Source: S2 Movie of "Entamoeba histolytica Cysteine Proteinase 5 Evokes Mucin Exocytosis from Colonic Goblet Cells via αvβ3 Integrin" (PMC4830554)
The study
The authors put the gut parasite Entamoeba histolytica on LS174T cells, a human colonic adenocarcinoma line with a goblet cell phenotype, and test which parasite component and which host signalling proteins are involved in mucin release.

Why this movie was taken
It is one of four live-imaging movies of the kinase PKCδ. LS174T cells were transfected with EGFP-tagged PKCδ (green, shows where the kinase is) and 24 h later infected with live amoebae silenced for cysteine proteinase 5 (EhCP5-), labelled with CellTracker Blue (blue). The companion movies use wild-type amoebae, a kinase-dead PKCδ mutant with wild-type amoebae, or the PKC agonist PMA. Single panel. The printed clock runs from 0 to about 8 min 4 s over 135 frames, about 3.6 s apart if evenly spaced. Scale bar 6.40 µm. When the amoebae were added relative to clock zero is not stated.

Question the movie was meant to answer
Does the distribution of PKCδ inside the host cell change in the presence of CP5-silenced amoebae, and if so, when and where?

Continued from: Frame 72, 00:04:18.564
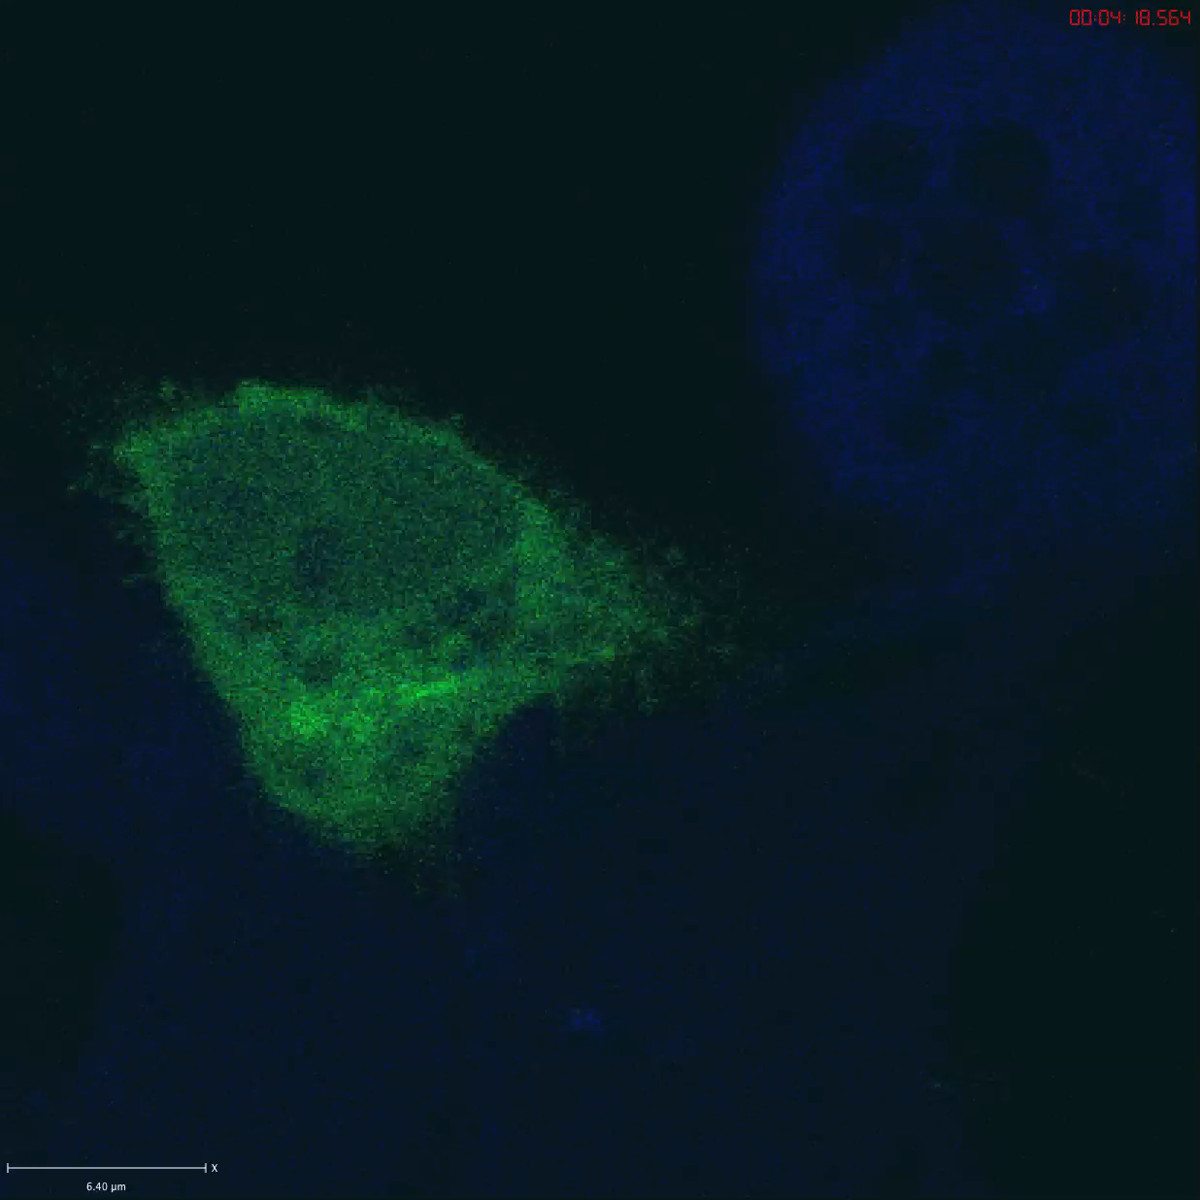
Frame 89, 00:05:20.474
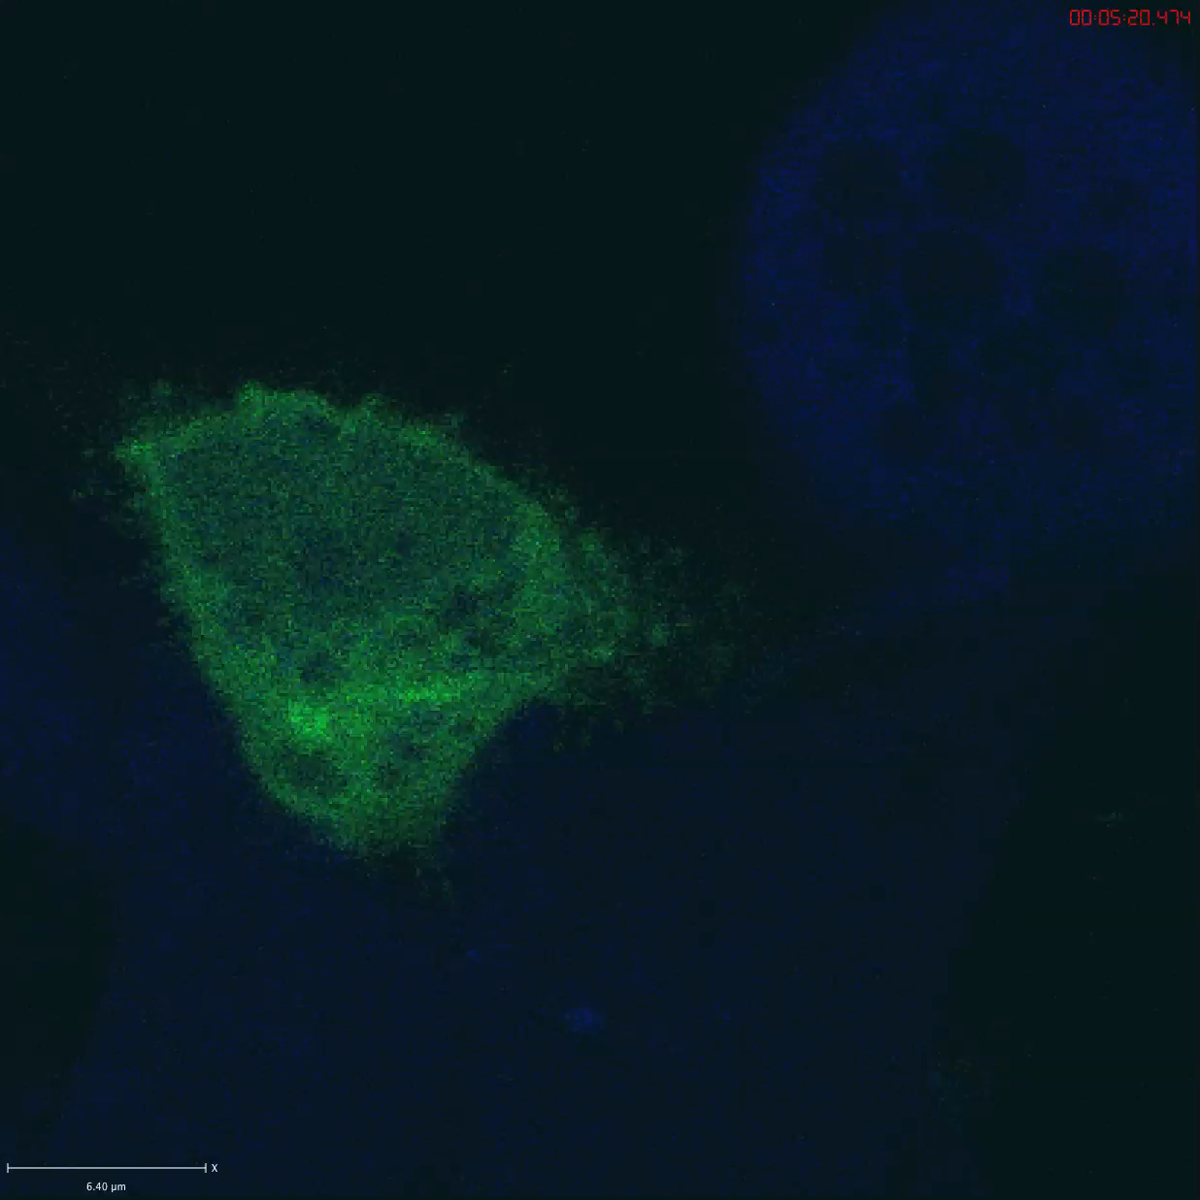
PKCδ still shows no sustained capture at the plasma membrane past five minutes. The host's margin is more scalloped and looks thin and bright in places, mainly at the corner farthest from the amoeba, but these stretches stay broken and follow the thin cytoplasm around the nucleus.

The clearest change in PKCδ is internal. The compact body rises from about 1.8 to 2.0 times the nearby cytoplasm and takes on a darker centre, so the kinase now outlines a curved shape about 1.3 µm across. That looks more like kinase on the wall of a vesicle or a bent Golgi membrane than a solid aggregate. The elongated patch stays roughly level. Just beneath, the unlabelled compartment keeps widening and is clear by about 4:40 to 5:00, now roughly 2 µm long. It stays inside the cell; swelling, vesicle fusion or a shift in focus could explain it, and no release is evident.

The arm facing the amoeba thins and frays, probably through slight retraction or a tilt out of the plane.

The amoeba's large vacuoles drift together by up to about 1 µm toward the host's side, while its near edge advances less, roughly 0.4 µm. Internal flow with a small shape change or slow rolling would explain this. The gap remains, so contact is still unproven.

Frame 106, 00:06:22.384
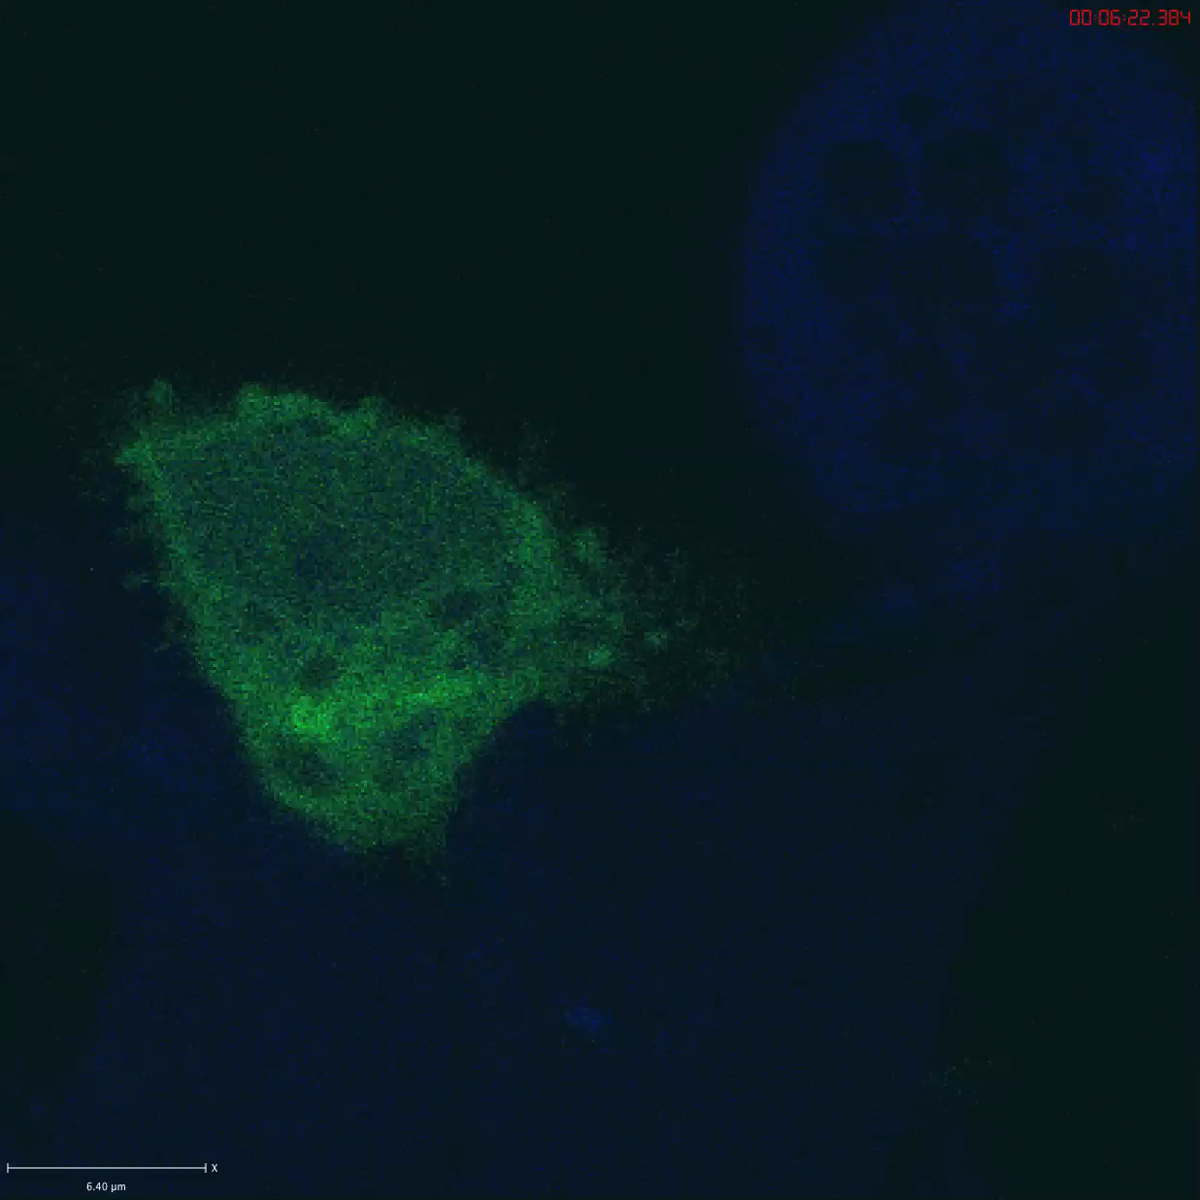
PKCδ remains cytosolic past six minutes, still weaker in the nucleus, with no continuous plasma-membrane rim to suggest sustained capture by diacylglycerol. The compact internal body keeps its bright wall and darker centre at about twice the level of nearby cytoplasm, so this local enrichment is lasting rather than a flicker. The elongated patch looks more diffuse at the end.

The host's surface is livelier than its kinase. The arm facing the amoeba loses about 1 µm of its length in this plane and leaves small labelled spots, of which two on its flanks are rounding into knobs. Short processes and bumps stand out along the side away from the amoeba and over the nucleus. The knobs look evenly filled, so they are probably blebs or ruffle tips holding cytosolic kinase, cut by the optical section, rather than sites of recruitment. The large unlabelled compartment persists and excludes the kinase more clearly, so nothing indicates that it has fused with the surface.

The amoeba's large vacuoles and near edge now almost hold still, so the previous drift did not become an advance. Smaller vacuoles still come and go. The haze beneath it remains near the host's arm without resolving into contact.

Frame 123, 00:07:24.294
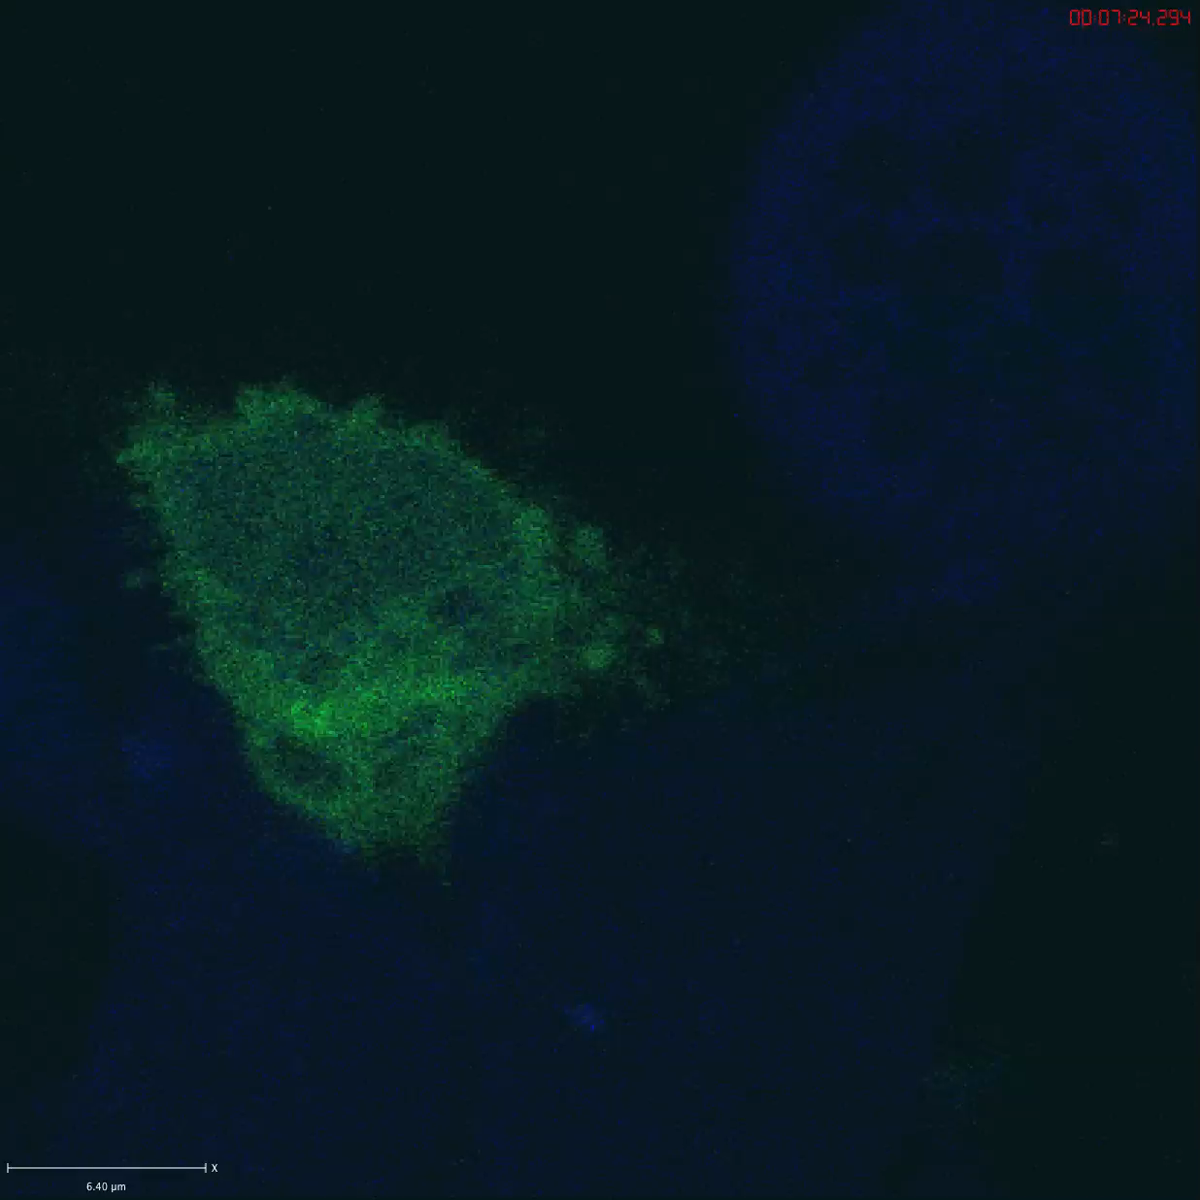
PKCδ remains cytosolic past seven minutes. The kinase is still weaker in the nucleus and forms no continuous rim, including on the amoeba-facing side, so sustained diacylglycerol capture at the plasma membrane remains unsupported. The compact internal body stays at about twice the cytoplasm, but its bright wall opens from a ring toward an arc. The elongated patch weakens from about 1.7 to 1.6 times the cytoplasm, below its earlier level, so part of this pool is probably dispersing or leaving the plane. A small unlabelled vesicle beneath the nucleus fades, probably by leaving the plane, while the large compartment keeps a clear outline, so no granule release is evident.

The host's arm now shows rounded, labelled knobs as the fainter material around them recedes. They persist from frame to frame, so they are real protrusions, probably small blebs or ruffle tips filled with cytosolic kinase. Similar bumps along the margin over the nucleus argue against a response aimed at the amoeba.

The amoeba's near edge advances about 0.3 µm toward the host along its length, while its vacuoles lose contrast as the dye bleaches. The dim patch beneath it persists and lies along thin strands bordering a neighbouring cell, which makes an amoeba extension less likely. Contact remains unproven.

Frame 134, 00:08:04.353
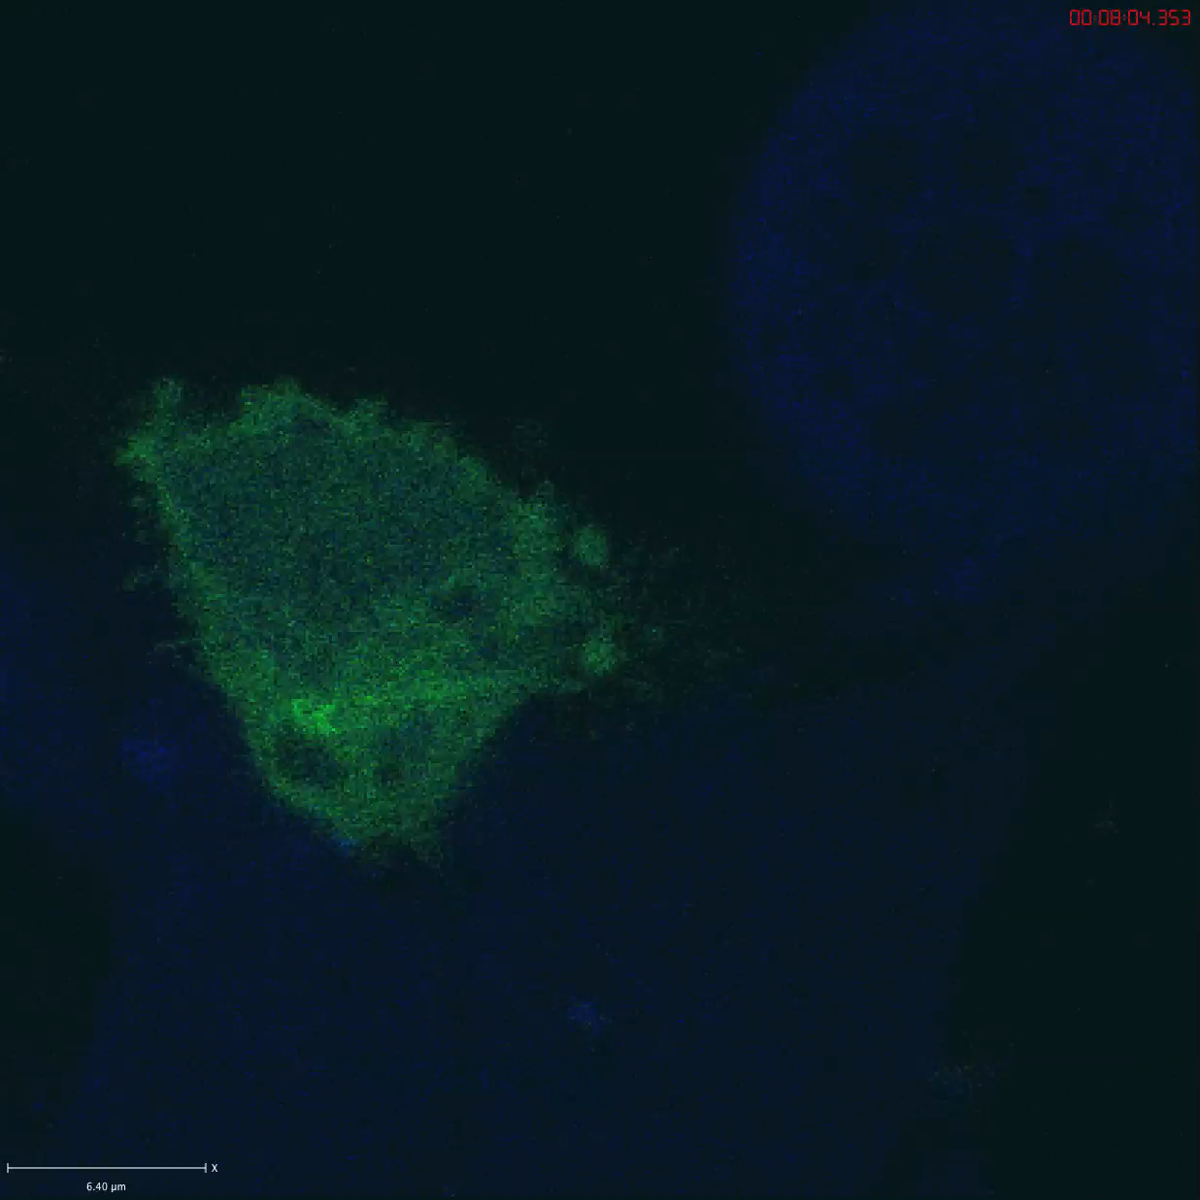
PKCδ ends the recording as it began at the cell surface: cytosolic, weaker in the nucleus and without a continuous plasma-membrane rim. The margin over the nucleus looks a little sharper, but the label there still follows the thin cytoplasm and its short processes. The compact internal body holds its place as a bright arc, still about twice the cytoplasm, while the elongated patch narrows and weakens further to its lowest level, about 1.5 times. The internal pool has therefore been redistributed, though nothing here links that to the amoeba.

On the arm, one knob becomes rounder and smoother, about 1.2 µm across, while the smallest outer one fades. The rounding favours a bleb over a ruffle tip, and its filled interior suggests cytosolic kinase. The large unlabelled compartment persists and a smaller one beside it becomes clearer, so no granule release is evident.

The amoeba's near edge stays put and its vacuoles show no clear new movement.

Over eight minutes, this cell shows no sustained PKCδ recruitment to the plasma membrane. That fits a requirement for CP5, but without visible contact or a known addition time, it cannot establish one; the wild-type and PMA movies are the needed comparisons.

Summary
In goblet-like LS174T cells, amoebic CP5 is reported to engage integrin and drive mucin release through FAK, PI3K and PKCδ (PMC5626970). In other cells, PKCδ moves to membranes when diacylglycerol appears there, within seconds (PMC4946917). Here EGFP-PKCδ fills the cytoplasm at 0:00, is weaker in the nucleus and brightens in a few internal patches. It shows no sustained plasma-membrane capture through 8:04, although EGFP dims by about a third and the amoeba's dye by about 70%, mostly by bleaching.

The internal pool does shift. A second compact body, about 1.5 µm from the first, overtakes it at about 2:30, reaches twice the cytoplasm by 5:20 and looks ring-like, then arc-like; the elongated patch fades late. The surface remodels too. The margin roughens gradually from about 2:15, and the arm facing the amoeba recedes by roughly 3 µm from the start, leaving rounded knobs. An unlabelled compartment widens from about 1 µm to over 2 µm, clear by 4:40 to 5:00. The CP5-silenced amoeba draws back by under 1 µm in the first 30 s, then its edge creeps about 1 µm toward the host, without visible contact. No granule release is evident.

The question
PKCδ does not gather at the plasma membrane at any time. Kinase just inside the edge, relative to the interior, changes only from 0.84 to 0.94 over eight minutes, without a continuous rim on either side; small protrusions could account for that, and weak local recruitment cannot be excluded. The same measure rises from 0.83 to 1.15 in the wild-type movie, where the amoeba touches the host within 30 s and parts of the edge and vacuole walls brighten over the next minutes. It rises from 0.75 to about 1.3 in the PMA movie, with an obvious rim by about 5 min. The internal redistribution, from about 1:12 to 5:20, is real in this plane but not linked to the amoeba.

The movie answers partly. The contrast fits a need for CP5, but each condition is one cell, contact differs between movies, and addition times are unknown.

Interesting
1. PKCδ moves between internal bodies (2:15 to 5:20), and the brighter one becomes ring-like. It may coat a vesicle or Golgi membrane carrying diacylglycerol; PKCδ goes to internal membranes in some other cells (PMC4946917). An overexpression aggregate or objects crossing the focal plane are alternatives. I am fairly sure of the change, unsure of the cause. A Golgi marker, a diacylglycerol sensor, C1-mutant PKCδ, FRAP and z-stacks would test this.

2. The host's arm recedes, blebs form and the probable nucleoli fade, while the nucleus-to-cytoplasm ratio stays near 0.55 to 0.6, so net nuclear entry is unlikely. Neighbouring unlabelled cells also brighten steadily in the dye channel, one region roughly doubling above background, as the amoeba dims. Light stress raising autofluorescence, dye leaking from the amoeba, or early injury could contribute. Blebs also occur in the companion movies, so they are not specific to CP5 silencing. Confidence in the cause is low. Uninfected cells at equal exposure, unlabelled amoebae and caspase reporters would separate these.

3. The unlabelled compartment may be a swelling vacuole, a macropinosome or merged mucin granules; arrival from another plane is possible. Its gradual widening favours growth, with moderate confidence. Z-stacks with fluid-phase dextran and a MUC2 or granule-membrane marker would identify it.

